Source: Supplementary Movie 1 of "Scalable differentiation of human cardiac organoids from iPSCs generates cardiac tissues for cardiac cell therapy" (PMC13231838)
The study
The authors differentiate human induced pluripotent stem cells (line NP0040-8) into three-dimensional cardiac organoids, at small scale in 96-well plates or at large scale in stirred bioreactors, characterise them, and test them in a pig model of myocardial infarction.

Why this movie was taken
It is part of the basic description of the small-scale organoids. Cells were aggregated in U-bottom ultra-low-attachment 96-well plates, treated with CHIR99021 on day 0 for 24 h, then from day 2 with Wnt inhibitors (IWP2, XAV939), VEGF, bFGF and 8-Br-cAMP, and from day 4 with VEGF and bFGF. The film shows living, free-floating organoids on day 7 of differentiation, the day the switch to maturation medium begins; whether it was filmed before or after that switch is not stated. It is a single-panel transmitted-light view with no fluorescent marker; dense tissue looks dark. Several organoids are in the field, some cut off by the frame edge. A scale bar is at lower right, its label too small to read. The frame interval and total duration are not stated.

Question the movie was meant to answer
What do the organoids look like on day 7, and do they show any activity of their own; if so, which ones, where and with what timing?

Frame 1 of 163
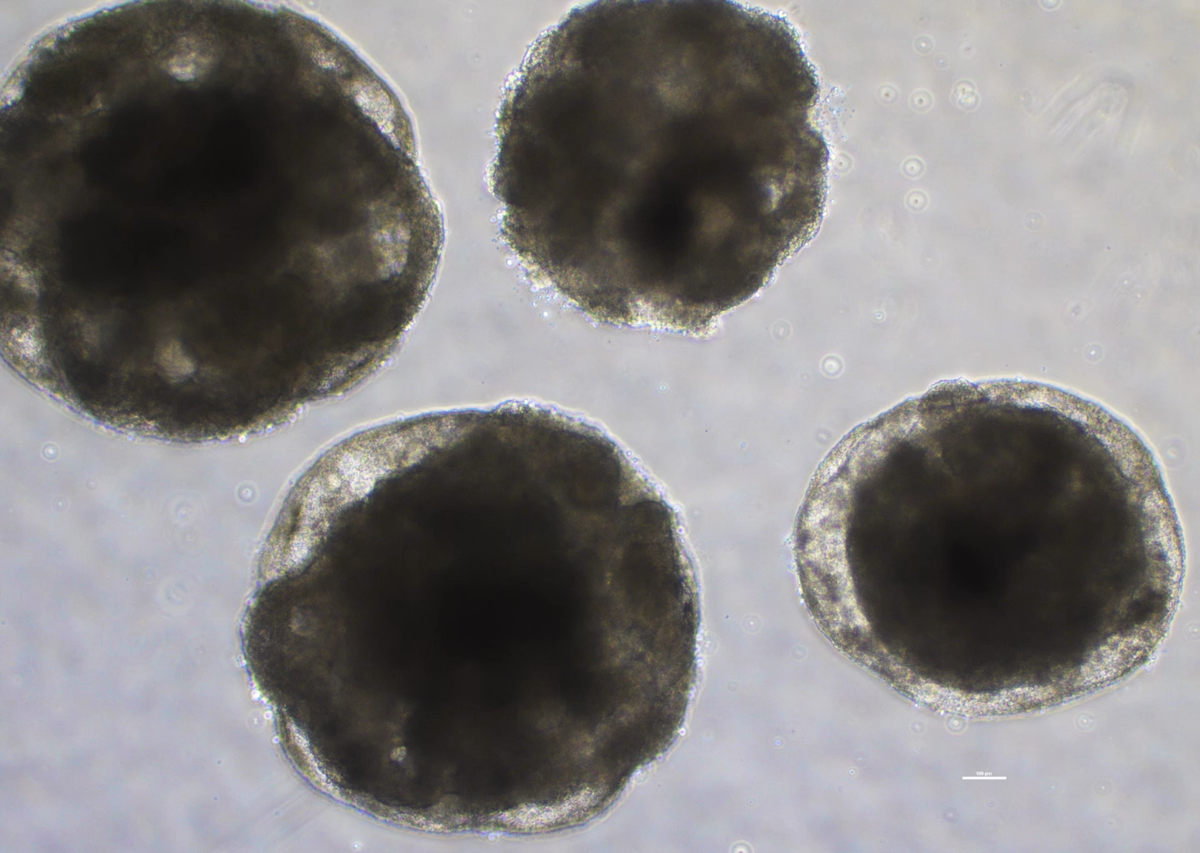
These are human cardiac organoids a week into differentiation. CHIR99021 activates Wnt signalling and pushes the stem cells toward mesoderm; IWP2 and XAV939 then block Wnt to favour cardiac fate, while VEGF and bFGF support endothelial and other mesodermal cells. In other iPSC cultures, the first cardiomyocytes begin beating at around this age: immature cells depolarise spontaneously, calcium enters and is released from internal stores, sarcomeres shorten, and gap junctions carry the excitation to neighbours. The movie asks whether these organoids have reached that point, and whether each has its own rhythm, since separate floating bodies share no electrical connection.

The tissue has already organised into distinct compartments, differently in each of the four organoids. One has a compact core almost completely surrounded by a translucent zone under a thin, smooth outer layer; its neighbour has a broad crescent of this zone on one side; a third has several smaller clear pockets. The fourth is dense nearly to its ragged edge, where loose cells or debris cling. The clear zones are probably fluid-filled or loosely packed, and the dense tissue may hold the cardiomyocytes, but no marker identifies either. The dark centres reflect thickness and need not mean dead cells. One still cannot reveal contraction.

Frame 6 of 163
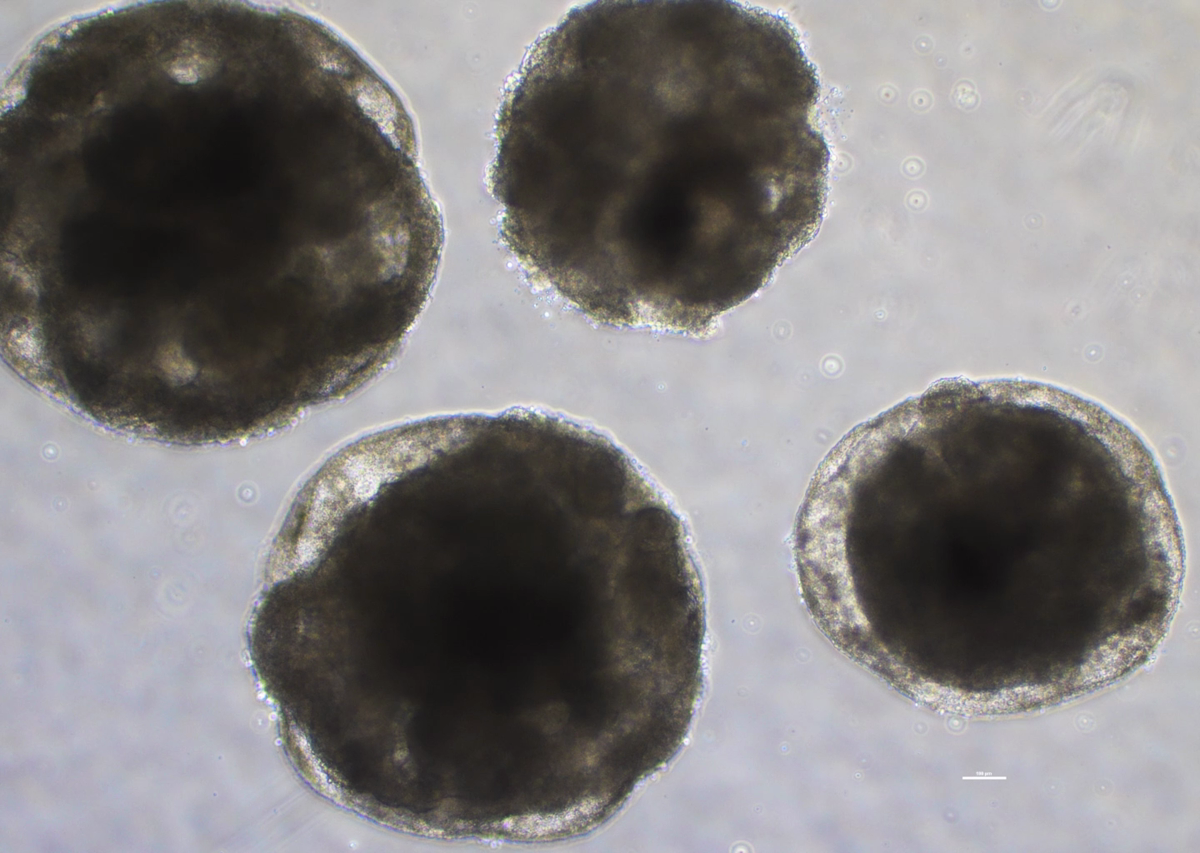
The largest central organoid, the one with the broad clear crescent, has begun to move under what is probably its own contraction. It held almost still at first, then its outline shifted away from the upper-left neighbour, mostly over the last two frames. Free debris stayed in place and the two smaller organoids moved very little, which argues against stage movement or a broad current in the medium.

The outer layer shifts more than some landmarks inside the dense tissue, so the body seems to be deforming or rotating as well as sliding. In other iPSC cultures, a group of coupled cardiomyocytes shortening on one side can pull passive tissue along, and a floating organoid, with nothing to anchor it, would recoil as a whole. That would fit here, but only a return stroke and repetition would separate a beat from simple drift.

The upper-left organoid is already changing shape before its neighbour moves: the side facing the ragged organoid draws in slightly over the first frames while its lower margin pushes outward. This may be a beat under way when filming began; the further outward shift at the end could partly be drag from the central body.

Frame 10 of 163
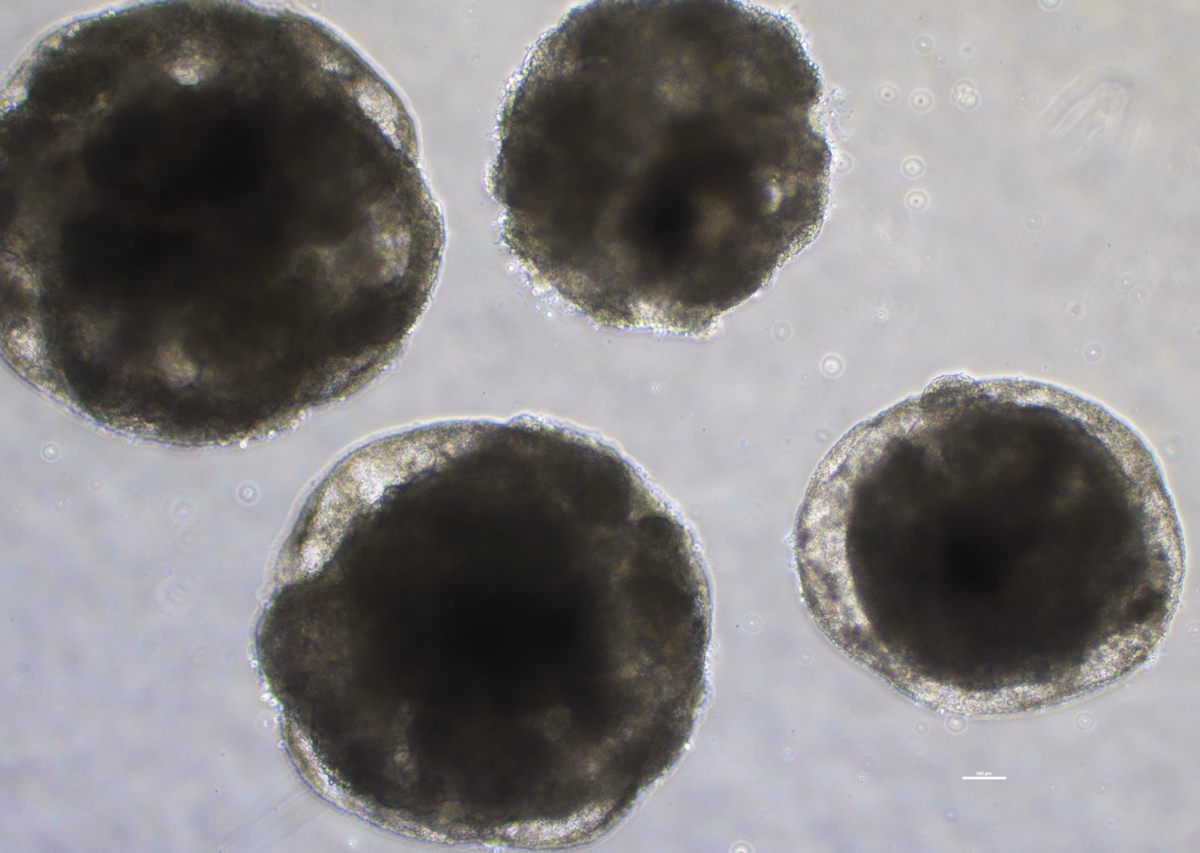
The central organoid nearly completes one displacement stroke, which probably brings it close to the peak of a contraction. Its whole margin moved further from the upper-left neighbour, mostly in the first two intervals, then crept. The clear crescent travelled with the outer layer and kept roughly its shape, while a landmark deep in the lower dense tissue moved only about a third as far as the far-side notch, again suggesting that the body turned or deformed.

Cardiomyocytes in other iPSC cultures shorten quickly while calcium is high and relax as pumps clear it, so a fast stroke followed by a slow phase would fit a beat. The clear region seems to be carried passively rather than squeezed, though one optical view cannot measure volume. No return stroke has occurred yet, so a drift that is slowing remains possible.

The other organoids are not still. The ragged one's flank farthest from the upper-left organoid eases outward and its outline enlarges slightly, and the upper-left one's lower margin pushes further out as its side facing the ragged organoid starts to recover. The rimmed one's poles rise slightly. With distant debris fixed, these may be parts of separate beats, but no complete cycle has been seen.

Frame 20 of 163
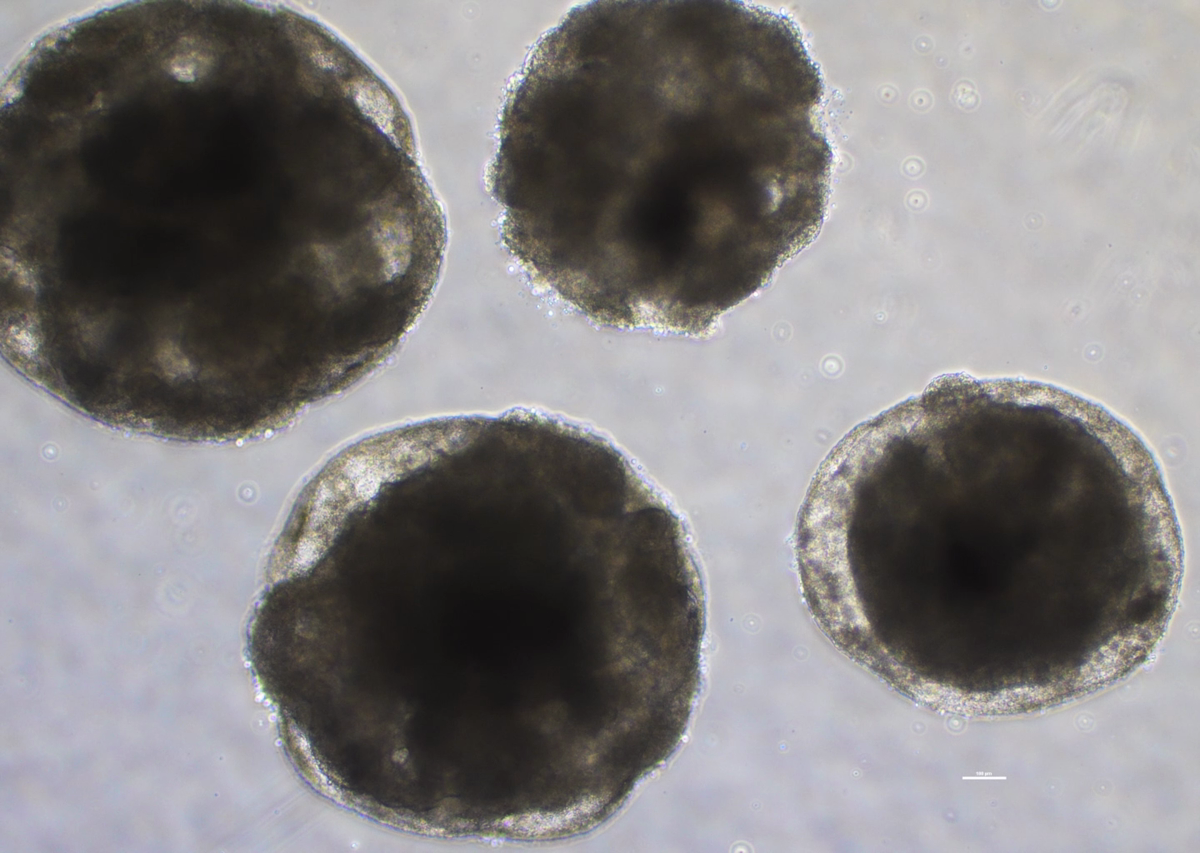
The central organoid now reverses direction, which weakens the drift explanation and makes a contraction–relaxation cycle more likely. It creeps to its furthest position in the first few frames, turns without a true hold, then moves back toward the upper-left neighbour, fastest near the end. This return runs at roughly half the peak speed of the outward stroke, and the body was slightly narrower, by under one percent, while displaced. Both favour the outward stroke as active shortening and the return as relaxation, though tilt could also change the outline.

The notch on the side opposite the crescent returns further than the nearby margin and the clear wedge there widens, while the deep lower landmark covers about a third of that distance. This uneven motion suggests that coupled cardiomyocytes pull on part of the wall and the body also turns.

The upper-left organoid recovers from its earlier deformation: its lower margin draws inward while the side facing the ragged organoid moves out. That is probably relaxation of its own beat. The rimmed organoid lengthens slightly as its lower pole eases down, and the ragged one finishes its small enlargement and then rests.

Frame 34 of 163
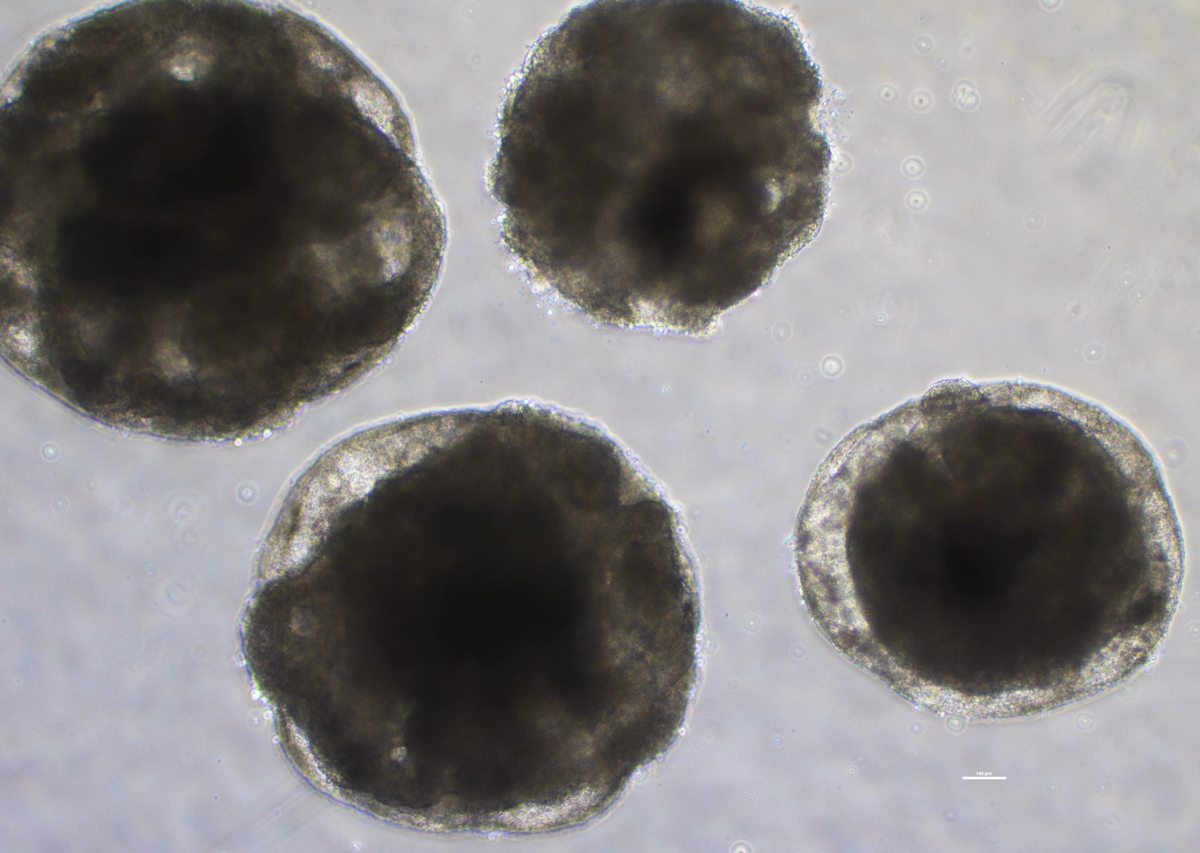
The central organoid finishes its return stroke and then rests, so it has gone out, turned, come back and paused. That makes a beat more likely than drift, although a second cycle is still needed. Its margin continues toward the upper-left neighbour during the first third to half of the interval, slowing steadily, then barely moves. A return that slows smoothly into a long rest looks like elastic recoil and relaxation, and the rest is probably the pause between spontaneous depolarisations. The notch and crescent travel furthest and the deep lower landmark much less, as expected if a patch of coupled cardiomyocytes pulls on passive tissue.

The rimmed organoid fires abruptly in the last two or three frames. Its upper pole drops, carrying the core and, to a lesser degree, the lower pole with it, so the whole body jolts as its pole-to-pole length begins to shorten. The suddenness and the shortening suggest contraction rather than drift, and the central organoid is at rest, so it cannot be the cause.

The upper-left organoid settles early and then holds its shape. The ragged one rests until its far flank just begins to edge inward in the last frame.

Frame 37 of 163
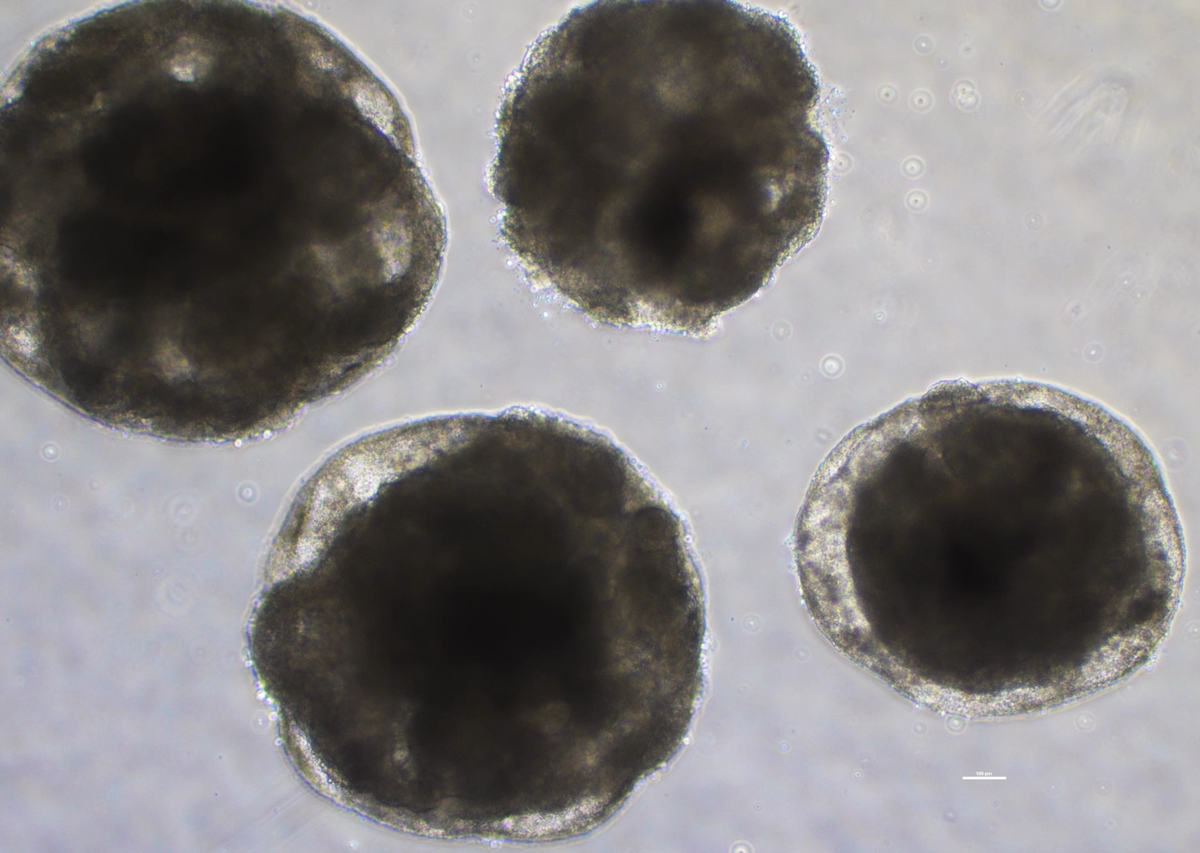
The central organoid begins a second stroke with the same direction and abrupt start as the first, so I now read this as a repeating beat rather than drift. It rests for the first interval, starts to move at the next frame, and by the last its margin and crescent have shifted clearly away from the upper-left neighbour. The onset comes about 31 frames after the first, though real time is unknown. A pacemaker-like group of immature cardiomyocytes probably depolarised again and recruited coupled neighbours. The deep lower landmark moves far less than the margin and loses sharpness, so the body probably also tilts.

The ragged organoid now contracts. Its far flank pulls in quickly and its outline shrinks, starting before the central body moves, so its neighbour's stroke cannot be the trigger.

The rimmed organoid reaches the peak of its jolt, then rises back while its pole-to-pole shortening keeps growing and its flanks ease apart. The bodily jolt is therefore brief, but the contraction beneath it continues. The upper-left organoid only shifts slightly along its lower margin as the central body moves away, probably dragged through the narrow gap. Three bodies are thus active close together but with distinct onsets.

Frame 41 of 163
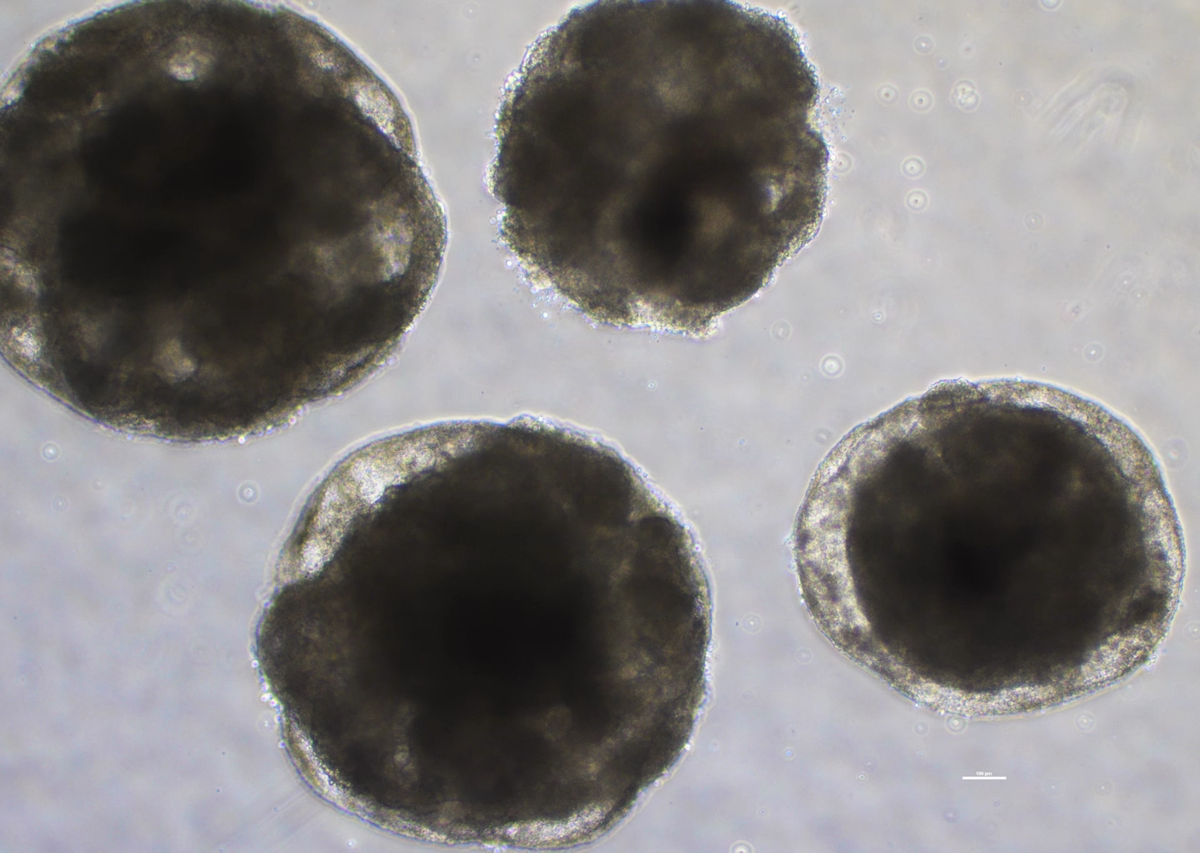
The central organoid nearly completes its second outward stroke, with the same order as the first: an abrupt start, a quick advance, then a slowdown. That repeated shape fits a calcium-triggered twitch in the same coupled cardiomyocytes, although calcium and force are not seen here. The far margin moves slightly less than the near one, so the body narrows a little, by under one percent, while most of the motion is displacement and a small turn. The clear crescent rides along with little change of shape, and the deep lower landmark moves much less than the notch. A local contraction that rolls or tilts the floating body would explain this, with the crescent passive.

The ragged organoid completes its inward pull and holds the contracted shape. The rimmed organoid settles back to nearly its former position but stays shortened from pole to pole and slightly wider, so its contraction outlasts the initial jolt.

The upper-left organoid lurches in the last two frames, with its tissue shifting toward the ragged organoid. The change is sudden and comes when its central neighbour is slowing, so it is probably the start of a beat of its own.

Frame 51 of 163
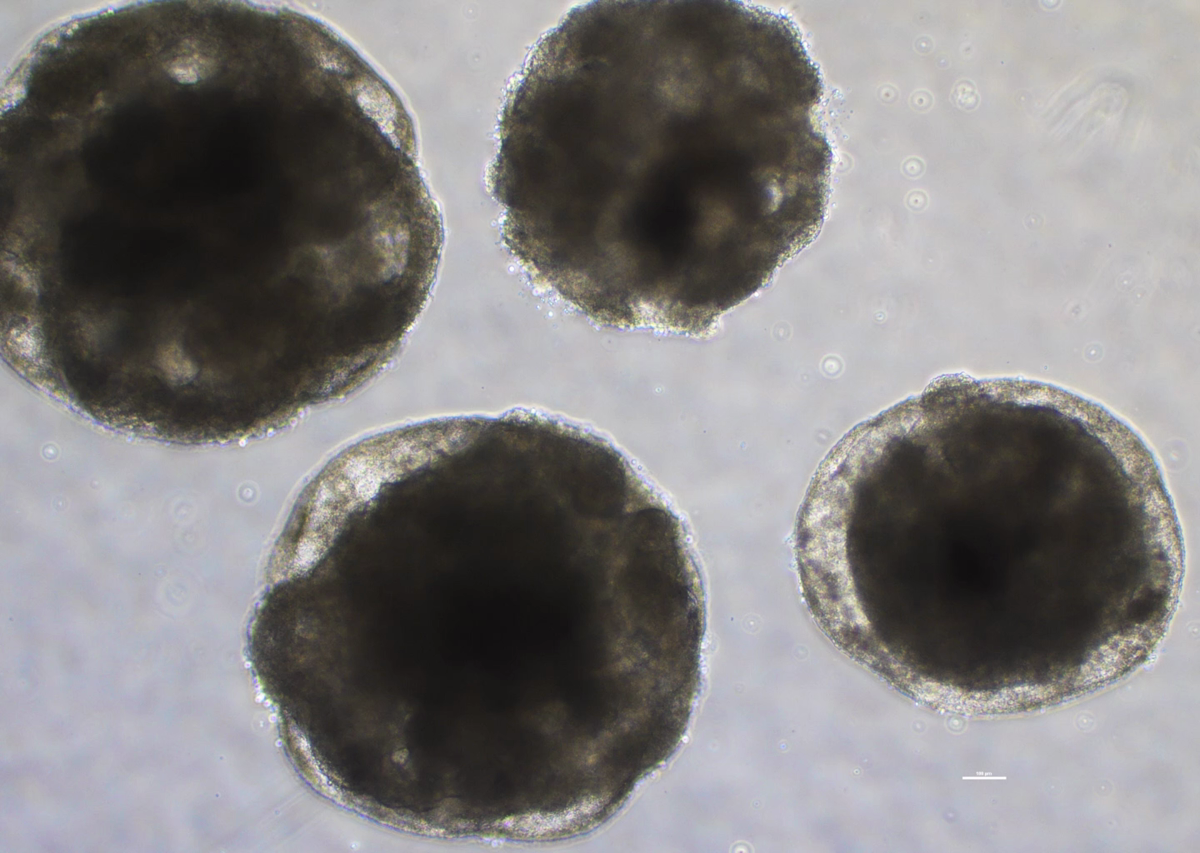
The central organoid passes its peak early in the interval, turns smoothly and moves back toward the upper-left neighbour over the last five or so frames, reaching about half its return. The half-way point again comes roughly 31 frames after its first counterpart, supporting a regular spontaneous rhythm in coupled cardiomyocytes. The far-side notch returns furthest and its clear wedge widens, while the deep lower landmark moves less. The slower, rounded return again looks like relaxation.

The upper-left organoid develops its own beat: the side facing the ragged organoid draws in within the first few frames and stays in, while its lower margin moves outward. This happens while the central body is near its turning point, so a push from that stroke is unlikely.

The ragged organoid relaxes. Its far flank moves back outward and its outline recovers, beginning before the central return, so this too is its own cycle: quick contraction, short hold, slower recovery. The rimmed organoid's upper pole also rises, with its lower pole following upward at first, and by the end it is regaining length. All four bodies are therefore probably active, each at a different phase.

